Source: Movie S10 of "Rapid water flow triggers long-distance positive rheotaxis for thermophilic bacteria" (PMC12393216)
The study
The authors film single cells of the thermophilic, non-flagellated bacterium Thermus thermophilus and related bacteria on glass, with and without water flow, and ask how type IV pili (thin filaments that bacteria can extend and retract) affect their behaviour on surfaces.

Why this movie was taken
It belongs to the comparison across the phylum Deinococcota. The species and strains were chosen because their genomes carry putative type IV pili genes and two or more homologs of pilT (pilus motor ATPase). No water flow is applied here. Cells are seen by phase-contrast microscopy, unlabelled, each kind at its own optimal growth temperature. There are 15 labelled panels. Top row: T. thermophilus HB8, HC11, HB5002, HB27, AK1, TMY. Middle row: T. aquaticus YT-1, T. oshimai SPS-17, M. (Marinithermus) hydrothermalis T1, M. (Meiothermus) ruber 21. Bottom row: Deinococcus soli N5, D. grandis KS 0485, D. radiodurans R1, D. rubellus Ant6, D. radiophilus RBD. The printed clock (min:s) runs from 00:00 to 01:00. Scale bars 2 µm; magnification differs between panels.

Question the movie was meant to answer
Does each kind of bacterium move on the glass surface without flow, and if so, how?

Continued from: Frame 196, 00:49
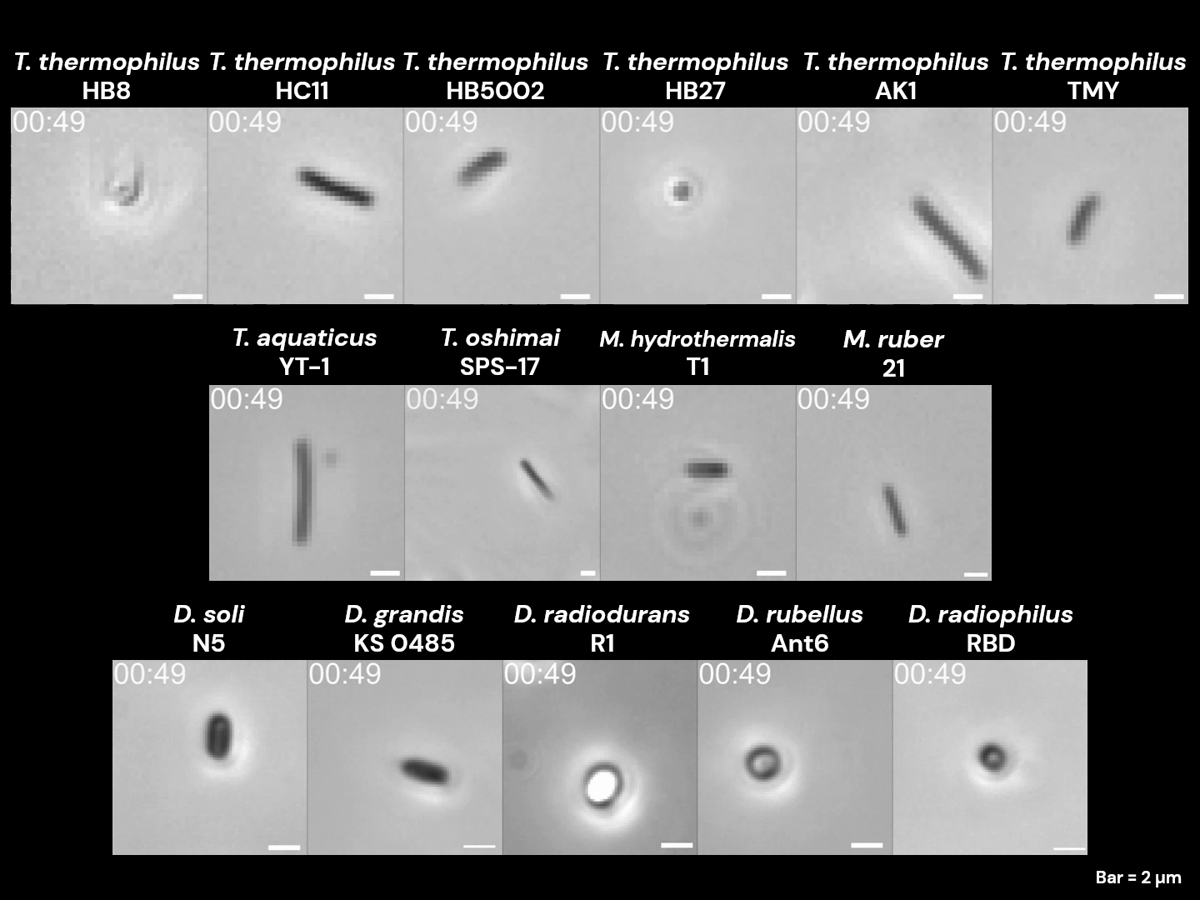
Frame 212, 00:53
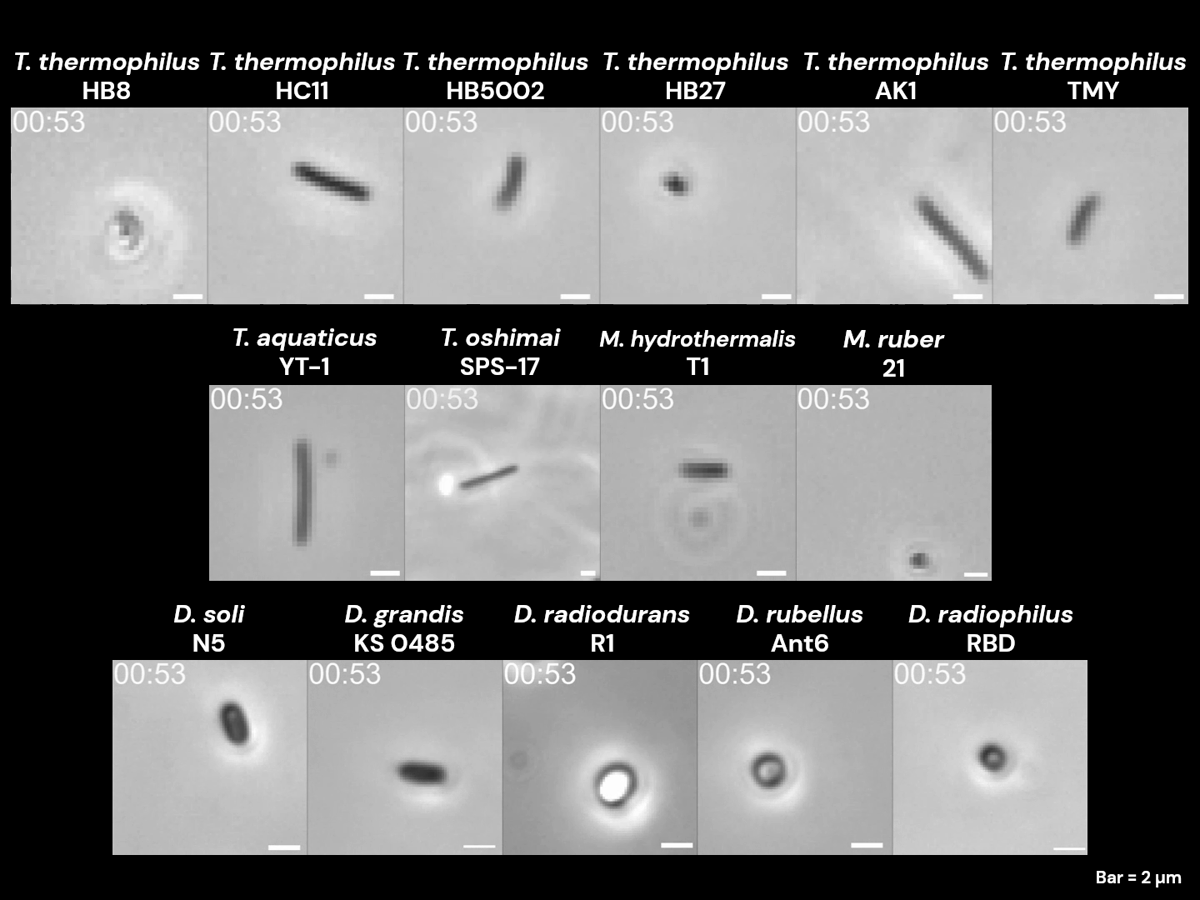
The *Thermus* and *Meiothermus* rods again hold one pole and release the other, and *M. ruber* shows how a pull can lead into standing. It slides about 1 µm lengthwise by 00:51, then shortens and stands by 00:53 about 1.5 µm beyond its leading end. The leading pole probably keeps reeling in its pili while the trailing pole lets go.

*T. oshimai* turns nearly a right angle by 00:50, its far end sweeping about 8 µm around a pole that stays nearly fixed. The brightest out-of-focus cells arrive only afterwards, which weakens the pushing explanation here. It then lengthens as it lies flatter.

HB5002 steepens, stands end-on at 00:52, and lies down again by 00:53, its upper pole held within about 1 µm. HB8 swings its raised end from one side at 00:50 to nearly the opposite side by 00:52 and is foreshortened at 00:53, flapping over a foot that shifts about 1–2 µm. HB27 tips slightly.

*D. soli* moves about 1.4 µm while turning, then stops by 00:52; loose tethering still suffices. *D. radiodurans* and *D. rubellus* drift under 1 µm, and *D. grandis*, fixed until now, starts to turn by about 10°. HC11 stalls and the others barely move.

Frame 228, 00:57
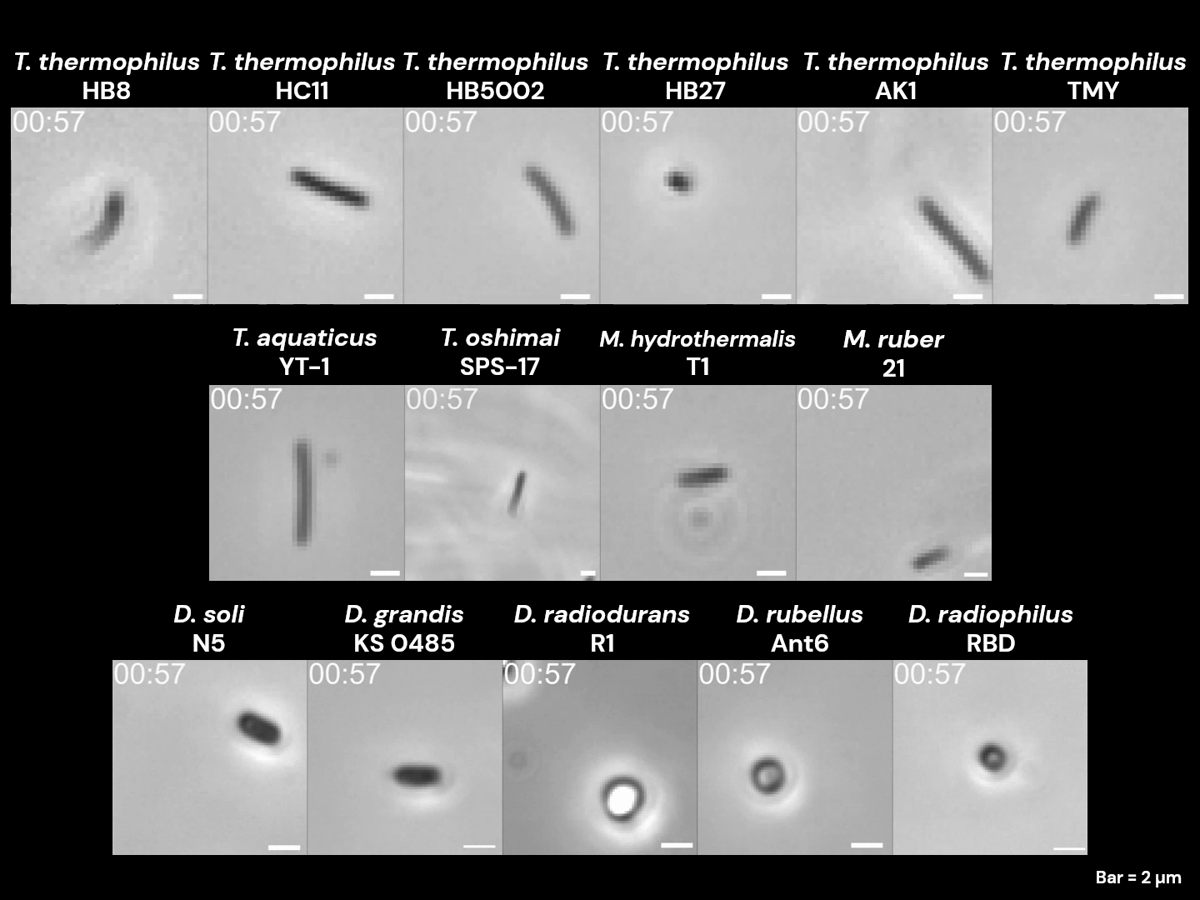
Three rods show the held-pole pivot at different stages, with one end fixed while the other swings. HB8 is clearest: its sharp pole stays within about 1 µm from 00:55 to 00:57, while the raised, blurred end points one way, passes through upright at 00:56 and comes down on nearly the opposite side. Retraction of competing pili at that pole probably drives this flapping: in the study's companion movies, standing HB8 cells flap but standing cells without PilT2 stay almost still, so thermal motion alone seems too weak.

HB5002 keeps its upper end within about 1 µm, sweeps the other roughly 5 µm and reaches full length by 00:57, so the swung pole has probably reattached. *T. oshimai* rocks, then swings steeply between 00:55 and 00:56 and foreshortens, its far end lifting; passing cells may have contributed.

*M. ruber* drifts about 1 µm upright, then topples between 00:56 and 00:57, one end landing near where it stood. Marinithermus turns slightly.

*D. soli* turns about 45° and moves 1.6 µm, gradually and without a clear fixed pole, so loose tethering still suffices. *D. radiodurans* drifts about 1 µm and *D. grandis* turns slightly; the others essentially hold still.

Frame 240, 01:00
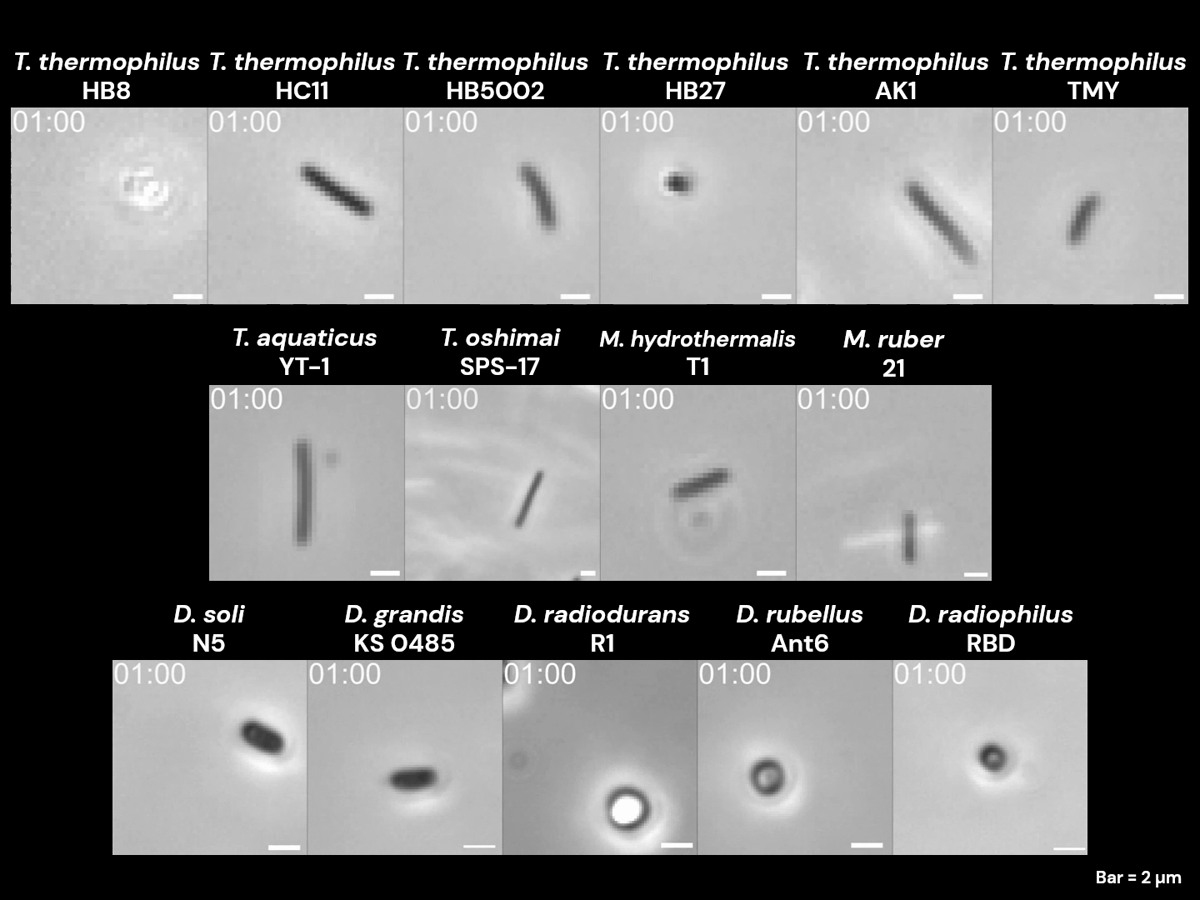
The *Thermus* and *Meiothermus* rods are still alternating pulls with pivots as the minute ends. AK1, without a lengthwise slide since about 00:25, backs up about 1.5 µm along its axis, opposite to its earlier slides, its trailing end paling by 01:00 as if lifting. Pili at the pole that now leads would reel it in this way. *M. ruber* rises almost upright by 00:58 and lies down nearly crosswise by 00:59, one end landing within about half a micrometre of its former position. An out-of-focus cell passes and could have nudged it, but that pole held.

*T. oshimai* rocks across and back, then flattens to full length, its pivoting pole shifting about 2.5 µm. HB8 passes through a compact, steep posture, tilts, then turns bright and ringed, as it has whenever it stands on end. HC11, HB5002 and Marinithermus pivot modestly.

TMY, HB27, *T. aquaticus* and the *Deinococcus* shift under 1 µm. Over the minute, pilus-like pulling is therefore convincing only in certain rods; carrying pili genes does not guarantee it here, although one cell per strain cannot exclude it elsewhere.

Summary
In rods such as these, type IV pili are known to extend from the poles, stick to the surface and, as PilT-type motors retract them, pull the cell. The moving *Thermus* and *Meiothermus* rods fit this scheme by alternating pulls with pivots about a held pole, and in most of them it is nearly always the same pole. HB5002's held pole creeps about 0.2 µm per second while the other swings; its body wanders about 6 µm and returns near its start. *M. ruber* hinges on one pole until about 00:33, then crawls roughly 10 µm with that pole in front, to 00:53. *T. oshimai*'s leading pole ends about 11 µm from its start. HC11 re-aims through the upright at 00:34–00:37 and slides about 2 µm by 00:44. HB8 flaps from side to side over a foot that creeps only a few micrometres. AK1 stays flat, sliding in bursts to about 00:25 and backing up near 01:00. HB27 travels early and mostly stands from 00:08. Marinithermus stands from 00:06 to 00:27, then pivots, one pole fixed throughout. TMY and *T. aquaticus* only creep, the latter first one way, then back. *D. soli* and *D. radiodurans* wander several micrometres without a held pole; *D. rubellus* drifts about 1.5 µm, *D. grandis* only turns late, and *D. radiophilus* is fixed. Pili were never visible.

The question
The movie answers partly. HC11, HB5002, AK1, *T. oshimai* and *M. ruber* move over the glass without flow, by lengthwise slides and polar pivots; HB8 mainly flaps while creeping, and HB27 travels briefly. AK1 (00:15–00:21), HC11 (00:42–00:44) and *M. ruber* (00:38–00:53) show pulling best. *T. oshimai* clearly moves, but passing cells may have pushed it at times. Marinithermus changes posture without travelling; TMY and *T. aquaticus* barely travel. Flapping probably needs the motors: in the study's companion movies, standing HB8 cells lacking PilT2 stay almost still. The *Deinococcus* show no polar pivots, yet *D. soli*, *D. radiodurans* and *D. rubellus* keep a heading for several seconds, unlike free diffusion. Slow drag on loosely stuck cells, or pili acting all round a rounded cell, could cause this, and the movie cannot say which. One cell per kind, one minute and no pilus mutants in these panels leave cause and non-movers unsettled.

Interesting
1. One pole serves as hinge and as front: HB5002 and *T. oshimai* keep the same held pole all minute, and *M. ruber* first pivots on it, then crawls behind it. This fits biased pilus activity at one pole, proposed to make *T. thermophilus* stand (PMC12024867). Standing also works as a turning step, as in HC11 (00:34–00:37). The posture sequence is clear at one image per second; active lifting is a guess. Labelled pili would test it.

2. AK1 keeps nearly the same orientation yet slides one way until about 00:25 and, by 01:00, has backed up along its axis. HC11 also slips back at 00:38 before resuming. Pili may act at both poles, with the working pole switching. I am fairly sure of the reversals, less of their cause. Pilus labelling or fluorescent PilT could show which pole is active.

3. Marinithermus stands, topples and pivots about one pole that stays within about a micrometre of its start. Changing posture may need only attachment and release, whereas travel also needs repeated extension at new sites. Confidence is low from one cell. Longer tracking of many cells, with *pilT* homologs deleted singly if genetics allow, would test this.

